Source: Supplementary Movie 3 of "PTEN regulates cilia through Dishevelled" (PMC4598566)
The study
The authors ask whether the phosphatase PTEN has a role in cilia, using Xenopus laevis embryos, mice and a human retinal epithelial cell line. The skin of Xenopus embryos carries scattered multiciliated cells whose motile cilia drive fluid over the surface.

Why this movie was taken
It is one of two example movies of embryos injected with a morpholino that blocks translation of PTEN; companion movies show a control morpholino, and PTEN morpholino plus human PTEN mRNA. The live tadpole-stage embryo is held in a hole in agarose, and fluorescent microspheres are added to the water. The green spots are these beads, which report fluid movement; cilia and cells are not labelled. Single field at the dorsal or dorsolateral surface, spinning disk confocal. The caption gives recording at 30 frames per second and playback at 10 (the methods say 37); the figure legend gives about 300 frames over 10 s. No clock or scale bar is described. In the control movie anterior is on the right; the same orientation here is likely but not stated.

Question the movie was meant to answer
How do beads move over the skin of an embryo injected with PTEN morpholino, in speed, direction and shape of path?

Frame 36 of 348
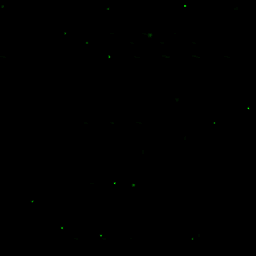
The system is the ciliated skin of a live Xenopus tadpole. In this epidermis, multiciliated cells sit scattered among mucus-secreting and other cells, each carrying roughly a hundred or more motile cilia. From other work, basal bodies dock at the apical surface and align with the body axis, so that dynein-driven effective strokes are directed toward the tail (PMC4741028) and push water broadly from head to tail. Neighbouring cells add their thrust to make a continuous current. PTEN removes a phosphate from the lipid PIP3 and also has protein targets, so losing it could alter cilium number, length, basal body orientation or beating. Here a morpholino blocks its translation, and the beads ask whether the remaining cilia still produce fast, straight, directed flow.

At this moment the skin and its cilia are invisible; about fifteen distinct beads sit well apart in the water above them, some sharp and others dimmer and broader, probably because they lie at different depths. The faint, evenly spaced marks on the same image line as several beads are probably readout echoes of those beads, so they say nothing about transport. A single frame cannot establish speed or direction, nor whether beads are carried by cilia, drifting or stuck. Displacement over the next frames must decide.

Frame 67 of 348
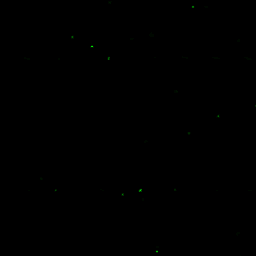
The embryo is not driving one shared current over this patch of skin. Instead, water already approaches from both ends of the body axis and turns aside. Over these 31 frames, about one second at 30 frames per second, two of the fastest beads each cover about 15 percent of the field along opposed paths: one runs obliquely tailward, the expected direction, and the other runs head-ward from the tail side. Both bend toward the lower flank, where a third bead has already left the field. Closer to the middle and toward the upper flank, most beads cover only 1 to 5 percent, several of them moving across the axis or head-ward. One well-focused bead barely moves, so it may be stuck or in still water. Steady, smooth paths argue against Brownian motion and point to weak bulk flow.

Ciliated cells probably give too little thrust, or push in poorly matched directions, so their local flows do not add up. Return flow in the agarose hole or depth differences could also contribute, and beads alone cannot tell short or sparse cilia from misoriented or slow-beating ones.

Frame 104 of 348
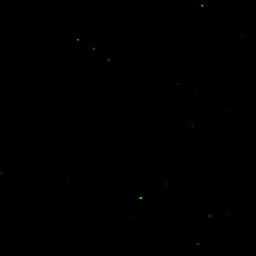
The skin still drives no common current. Each patch of water keeps its own smooth heading for more than a second, which points to stable local flows rather than random jostling. Beads toward the likely head-ward, lower side enter travelling tailward and obliquely across the axis, the expected sense; the best-focused one covers roughly 17 percent of the field and slows as it goes inward. From the tail side, dim beads run the opposite way, head-ward and obliquely across the axis, by 7 to 10 percent. Elsewhere, beads creep across the axis, and near the field's lower middle, close neighbours separate in different directions. Three neighbouring beads show graded speeds, the slowest nearly stationary, so still water becomes a more likely explanation for it than sticking, though sticking is not excluded.

This pattern suggests weak, spatially uneven pumping, with tailward water slowing as it nears opposing water and turning aside or recirculating. Beads slipping between depths may contribute. The cause, whether fewer, shorter, poorly beating or misaligned cilia, remains unresolved, as does the effect of PTEN loss without the control.

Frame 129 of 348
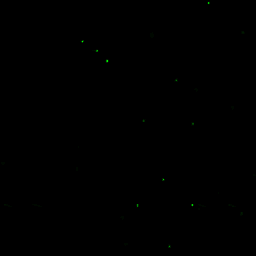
The skin now looks less like it drives one weak current and more like it sustains opposing local streams that meet. Tailward-moving water still enters from the likely head side, carrying its fastest bead about 11 percent of the field in 0.8 s, while a bead that entered close to it turns off toward the upper flank by about 9 percent. Dim beads nearer the tail run head-ward and obliquely across the axis, and the fastest also covers about 11 percent. Between these flows, one bead continues toward one flank while its neighbours head toward the other, the fastest covering about 11 percent. This resembles a stagnation zone, where opposed streams turn sideways.

One bright bead changes from elongated along the axis to elongated across it, probably a stuck pair turned by the local flow toward the direction in which the water is being drawn out. The row of three keeps its speed gradient, and the slowest still barely shifts, as expected for nearly still water.

Multiciliated cells with poorly matched stroke directions could produce this pattern, but so could weak pumping with recirculation in the agarose hole. The beads do not separate these possibilities, or show which cilium defect is responsible.

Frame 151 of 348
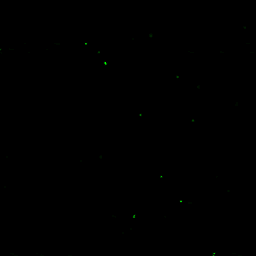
The skin still fails to merge its thrust into one current, and the opposed streams persist for another 0.7 s. Tailward flow from the likely head side weakens inward: a dim bead there covers about 10 percent of the field, drifting obliquely tailward and strongly toward the upper flank, while a sharp bead further in covers only about 5 percent. A dim bead nearer the tail runs head-ward by 9 percent. Between them, beads keep separating toward opposite flanks, and one leaves the field on each side, supporting the diverging region proposed earlier.

In the row of three, two beads creep head-ward while the third edges tailward, so the speed gradient includes a reversal along the axis. All three shift, which makes sticking there unlikely.

The bright bead flickers in outline but stays elongated across the axis, leaning toward the direction of outflow. That fits a stuck pair held along the line on which diverging water stretches. Poorly aligned or weakly beating cilia remain plausible causes, as does recirculation in the agarose hole.

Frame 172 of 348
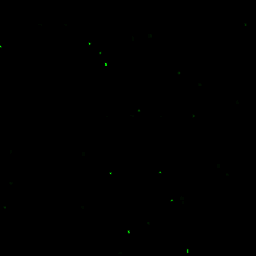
The skin still produces opposed streams rather than a shared current, and the meeting zone proposed earlier gains support. From the tail side, a bead runs head-ward and toward the lower flank, about 7 percent of the field in 0.7 s, slowing as it nears the zone. From the likely head side, another creeps tailward by under 4 percent and also slows. Between them, a bead speeds up toward the lower flank, while several others continue toward the opposite flank. Slowing on approach and speeding up sideways fits a stagnation flow. Closer to the field's lower edge, tailward water stays steadier and faster, about 10 percent.

The head-ward bead also sharpens steadily, so it probably changes depth, making vertical recirculation plausible alongside poorly matched cilia.

In the row of three, the outer two still drift slightly head-ward while the inner one edges only across the axis. They therefore keep drawing together along the axis, and the graded speed remains.

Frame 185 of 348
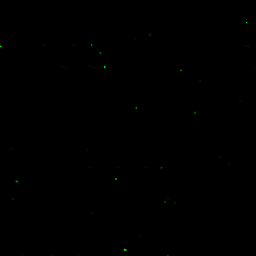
The skin leaves the water above it in the same standing pattern, and the meeting zone is now well supported. Two sharp beads approach from the tail and head sides, their separation along the body axis shrinking by about a fifth in 0.4 s. Water leaves sideways: one bead moves toward the lower flank by 7 percent of the field, accelerating as it goes, while another moves toward the opposite flank by under 2 percent. Farther out on that side, beads spread apart slowly, and the middle bead of the row of three hardly moves.

At this scale viscosity dominates, so inertia is negligible: the streams do not collide, and the flow follows whatever drives it and the surrounding walls. A pattern this persistent implies steady driving, probably by cilia pushing weakly or in mismatched directions, though recirculation or background drift in the agarose hole could contribute.

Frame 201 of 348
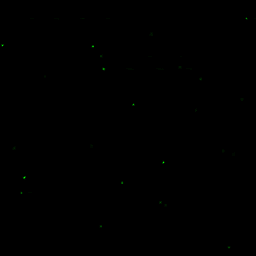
The skin keeps driving the same opposed streams for another 0.5 s, with no switch to a shared current. The two sharp beads flanking the meeting zone close in again, their separation along the body axis falling by about a fifth. Two beads near the tail side follow head-ward, each covering 3 to 4 percent of the field. Outflow toward the lower flank is faster, one bead covering 6 percent and others leaving the field, while beads toward the opposite flank move about 1 to 4 percent. A new bead enters from the likely head side, running tailward about 10 percent and slowing as it moves inward.

Farther toward the upper flank, the row of three goes on drifting toward the zone, its outer bead edging head-ward and its inner one tailward, so the row keeps shortening along the axis, while a dim bead nearby hardly moves. These small shifts hint at slow squeezing there too, as mismatched cilia or return flow in the agarose hole could produce, though depth differences could mimic it.

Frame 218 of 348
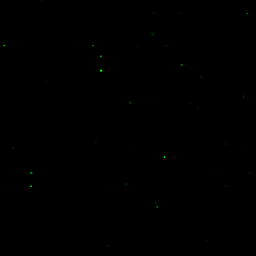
The skin may be turning water slowly on the tail side, but the beads do not yet show a loop. Over 0.6 s, two beads near the tail side run head-ward and slightly toward the upper flank by 3 to 5 percent of the field. Beads farther in turn toward that flank, those above them creep tailward by just over 1 percent, and a dim tail-side bead descends toward the lower flank by about 2 percent. These pieces could be limbs of an eddy, but the descending bead also faces the climbing ones, as in a second region of opposed flow. On the head side, water travels tailward along the lower edge at about 9 percent, while beads above it drift obliquely head-ward by 2 to 4 percent, so that stream divides.

Between them, beads still converge along the axis and the outflowing bead accelerates toward the lower flank, covering about 8 percent. The outer two beads in the row of three hardly move, while the inner one edges tailward by about 1 percent. Mismatched ciliary thrust could drive this pattern, as could return flow in the agarose hole.

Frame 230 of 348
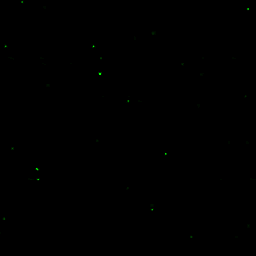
The skin keeps its two-sided pattern, and on the tail side two limbs of slow water now run toward each other rather than closing a loop. In 0.4 s, beads nearest the tail run head-ward and toward the upper flank by 3 to 4 percent of the field, while a dim bead from the upper flank descends toward them by nearly 2 percent. A bead between the two limbs stays almost still, as it would near a stagnation point as well as near the centre of an eddy. Farther in, beads turn toward the upper flank and edge tailward by just over 1 percent.

On the head side, tailward flow along the lower edge remains fastest, about 6 percent, with two newly entering beads heading the same way. Above it, beads drift head-ward and toward the upper flank by 1 to 3 percent. Between the two sides, two beads close their axial gap by another fifth, and the outflowing bead leaves over the lower flank.

Such steady opposed flows suggest neighbouring patches of cilia driving water unequally or in mismatched directions, though confinement by the agarose hole could produce them too.

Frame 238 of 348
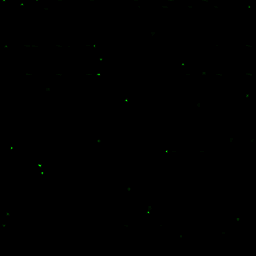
The skin still sustains the same opposed streams for another 0.3 s, and the facing limbs on the tail side keep closing. Near the tail, two close beads and one behind them run head-ward and toward the upper flank by 2 to 3 percent of the field. The rear bead of the pair gains on its leader, so this stream slows as it advances. A dim bead descends almost straight toward them by just over 1 percent. Unless the beads lie at different depths, that suggests a second meeting region, with water escaping slowly along the body axis; a dim bead further in does creep head-ward.

On the head side, lower-edge water remains fastest, 4 to 5 percent tailward, while beads above it go head-ward by 1 to 2 percent. Between the two sides, the axial gap narrows by another fifth.

Patches of cilia pushing in mismatched directions could produce this, as could return flow in the agarose hole.

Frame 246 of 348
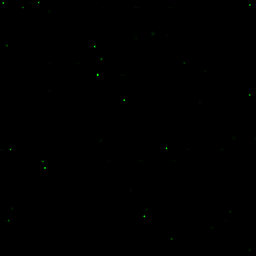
The skin still supports two slow meeting regions and no shared current, and the second one, near the tail, gains support. In 0.27 s, the close pair there climbs toward the upper flank by about 2 percent of the field, its rear bead again closing on its leader, while dim and sharp beads from the upper flank descend toward it by about 1 percent. Between them, one bead now edges tailward and another head-ward, each under 1 percent, as expected if water escapes both ways along the body axis. Not every bead fits, since two farther inward creep tailward.

The first region also holds: two beads flanking it close their axial gap by roughly 30 percent. The head-side stream stays fastest, 4 to 5 percent, and bends: beads farther out climb as they run tailward, while one farther in descends.

Such fixed but differently directed flows suit patches of cilia with unequal or mismatched thrust. Return flow in the agarose hole could look similar.

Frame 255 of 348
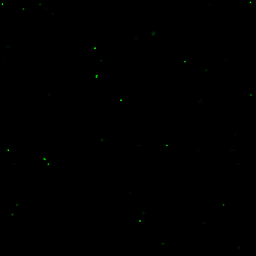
The skin still drives the same slow, opposed streams, and the second meeting region near the tail holds up. Over 0.3 s, head-ward water climbing toward the upper flank loses speed stepwise: the rearmost beads cover nearly 3 percent of the field, while the leader of the close pair covers about 1 percent. Upper-flank beads descend toward them by around 1 percent, and between these flows one bead edges tailward and another head-ward. A tailward bead farther in still does not fit that region, but could belong to the first one's inflow. There, beads on either side drift toward opposite flanks by about 1 percent. The head-side stream stays fastest, about 4 percent, its outer beads climbing and an inner one descending.

In other work, these cilia beat many times per second, so this pattern probably outlasts many beats. That suggests a lasting cause, such as fixed differences in stroke direction or thrust between cells, though steady return flow in the agarose hole remains possible.

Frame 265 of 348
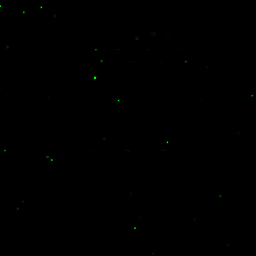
The skin still sustains the tail-side meeting region, and the clearest detail now is how the head-side stream divides. In 0.33 s, its outer beads run tailward while climbing slightly, by about 4 percent of the field. One bead turns steeply toward the upper flank, nearly 4 percent, while others peel off tailward and toward the lower flank by 3 to 5 percent. A dim bead beyond the split stays almost still. Higher up, beads drift toward the upper flank by about 1 percent, some also head-ward, strengthening the turn proposed there without closing it.

Near the tail, the climbing beads again slow stepwise, from 3 percent at the rear to just over 1 percent in the leader of the pair, and water still escapes both ways along the body axis.

At low inertia, such a fixed split needs persistent driving or confinement: mismatched thrust between ciliated patches is plausible, but return flow from the agarose walls could also split the stream.

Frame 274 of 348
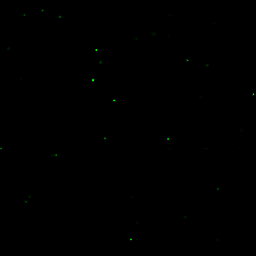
The skin still sets up the same slow flow, and the tail-side meeting region now shows both squeezing and escape. In 0.3 s, the two rearmost climbing beads cover about 4 and 3 percent of the field, so the gap between them shrinks by roughly 30 percent. Ahead of them, the sharper bead of the close pair passes its dimmer leader head-ward, so the two probably lie at different depths. Beads from the upper flank descend by about 1 percent. One bead leaves tailward at nearly 2 percent, faster than the earlier creep, while the head-ward one hardly moves. Because water is incompressible, squeezing along one direction must be balanced by outflow along another, possibly including vertically.

Outflow to the lower flank steepens with distance, from about 1 to nearly 5 percent. I would also correct the ranking: tail-side climbing water now matches the head-side stream's 4 percent. Drive from two opposed sides fits mismatched ciliary thrust, though agarose-bounded recirculation remains possible.

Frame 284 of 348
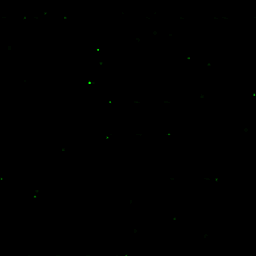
The skin still sustains the divided flow, but simple escape along the body axis near the tail now looks incomplete. In 0.33 s, two sharp beads there run tailward and toward the lower flank by nearly 2 percent of the field, while a dim bead farther tailward heads head-ward toward them by a similar amount. Beads also descend from the upper flank by 1 to 2 percent and climb from below by 3 to 4 percent. If they share a depth, water must leave vertically; otherwise, layers at different depths are sliding past one another. Either reading makes the flow three-dimensional, and I would soften the earlier picture of a flat meeting region.

The head-side split persists: one bead climbs nearly 4 percent while others run tailward 4 to 5 percent. Higher up, a dim bead drifts head-ward under 2 percent, supporting the turn without closing it. Outflow toward the lower flank speeds from about 2 to over 6 percent.

Mismatched ciliary thrust remains plausible, but vertical exchange would also suit recirculation in the agarose hole.

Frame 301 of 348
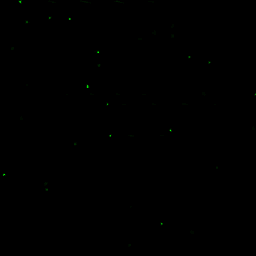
The skin still fails to impose one tailward current, and sliding layers now look likelier near the tail. Over about 0.6 s, climbing beads there run head-ward by 4 to 5 percent of the field. Beyond them, a faint bead appears and moves tailward and toward the lower flank by about 5 percent in under 0.3 s, roughly twice their rate. It is the fastest motion in that region and runs nearly opposite to the dim bead farther in. Its faintness suggests another depth, so out-of-plane flow must be part of the pattern, though true vertical motion is not shown.

Nearby, two sharp beads pass each other in opposite axial directions while their cross-axis gap narrows by about a tenth, combining shear with squeezing. The head-side split persists at about 5 percent along each branch, and outflow toward the lower flank again quickens with distance.

Cilia with mismatched thrust could drive such shear. So could surface transport with overlying return flow in the agarose hole, and bead depth relative to the skin is unknown.

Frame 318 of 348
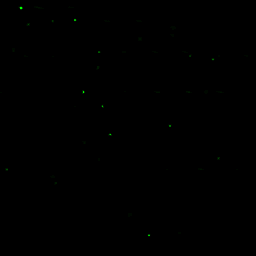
The skin still drives no common tailward current, and tail-side water now looks even more layered by depth. In about 0.3 s, a newly visible faint bead runs head-ward and toward the lower flank by about 5 percent of the field, while a nearby dim bead covers about 4 percent, mainly head-ward, in almost twice that time, and a sharp one barely moves. The faint tailward bead seen earlier also runs about 4 percent in 0.2 s before it is lost from view. Such different speeds fit a faster flow outside the sharp beads' plane.

A sharp bead following the climbing pair, on a path nearer the upper flank, covers only about 2 percent while the pair covers 4, so the gap widens. Speed on the tail side therefore depends on path or depth, not only on how far the water has advanced. Head-side water still climbs nearly 4 percent or runs tailward 5 to 7 percent.

Mismatched ciliary thrust could shear water this way, as could return flow above the skin, and PTEN's role needs the control.

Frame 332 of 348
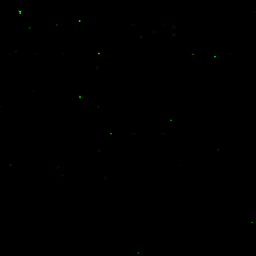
The skin still supplies no shared tailward thrust, and the faint fast beads near the tail now look like part of the outflow to the lower flank. In 0.47 s, the faint bead noted last time runs mainly toward that flank, and slightly head-ward, by about 8 percent of the field. The dim bead behind it, which had been going mainly head-ward, now bends the same way and covers nearly 7 percent. A bead already leaving over that edge covers about 8 percent. Close to the first two, a sharp bead stays almost still, so I would soften the case for a separate layer: speed rising away from a stagnation region could explain much of the contrast, though their dimness still suggests different depths.

Farther tailward, the climbing pair advances 4 percent while a sharp bead descends 2 to 3 percent toward it, closing their gap by nearly a fifth. Head-side water still climbs about 3 percent. Persistent inflow and sideways escape fit mismatched ciliary thrust, or circulation imposed by the agarose hole.

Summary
The tadpole's multiciliated skin cells should beat together to push water from head to tail. Here the skin, with PTEN translation blocked by morpholino, showed no shared tailward current. Times assume 30 frames per second and the likely head–tail orientation.

From the first intervals, about 1.2 to 3.5 s, water already came in from both ends of the body axis, slowed toward a meeting zone and left toward both flanks, faster toward the lower one. Beads entering together from the head side were already parting by 4.3 s, some running tailward and some climbing to the upper flank. The zone stayed in nearly the same place to the end, so this was one steady pattern rather than a series of stages. From about 7 s facing limbs of slow water marked a second meeting region near the tail. Its beads gave no sign of a closed eddy, and their different speeds and sharpness point to three-dimensional flow. Faint, faster beads appeared there from about 9.7 s, and opposed motion lasted to 11.1 s.

Such steady patterns need lasting drive. Cilia with mismatched or weak thrust are plausible, but recirculation in the agarose hole was never excluded.

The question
Beads moved in conflicting directions, with speed depending on place: the median track ran at about 3 percent of the field per second, and the fastest streams at roughly 12–19 percent. Tailward, head-ward and flankward motion coexisted. Paths were smooth; some were nearly straight, while others bent or turned, without completing a loop. Frames 36–129 show the conflicting directions, 172–201 the meeting zone and sideways escape, and 76–145 and 255–332 the divided stream.

The companion movies give the contrast. In the control embryo beads stream one way, tailward, at about 75–90 percent of the field per second over most of the field. The rescued embryo again shows fast tailward flow, though slower in part of the field. The other PTEN morpholino movie is intermediate, mostly about 12–23 percent per second. This movie is therefore the slower and more disordered of the two examples.

The movie answers partly. Direction and path shape are clear; speed is relative, without a scale and with an uncertain frame rate, and the comparison assumes equal magnification. One embryo per movie and an unknown imaging depth cannot show how PTEN loss acts on cilia.

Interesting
First, the outer pair in the row of three turns by about 86 degrees between frames 36 and 332, but it does not rotate as a unit. Its separation falls from about 19 to 10 percent of the field and then recovers to 19, which is squeezing along the body axis followed by stretching across it. Near the meeting zone a bright bead, probably a stuck pair, also swings from along the axis to across it, near the stretching direction of the outflow. Neighbouring cilia may drive water unequally, creating this strain. I am fairly sure of the motion, less of the cause. Mapping basal body orientation and beating beneath tracked beads would test it.

Second, one dim bead on the upper flank can be followed for nearly the whole movie and shifts only about 2 percent of the field in ten seconds while others stream past. It wanders slightly, and neighbouring dim beads creep as slowly, so nearly still water is likelier than sticking. Depth scans and fresh beads would help.

Third, dim and sharp beads near the tail move at different speeds and sometimes in opposite directions. Before frame 36, another bead ran tailward and toward the lower flank there at about 13 percent per second, much as the faint bead did near the end. Surface transport beneath return flow is possible, but I am unsure, because speed also varies with position. Imaging beads at measured heights, in this chamber and an open one, with paralysed-cilia embryos as controls, could separate ciliary drive from confinement.

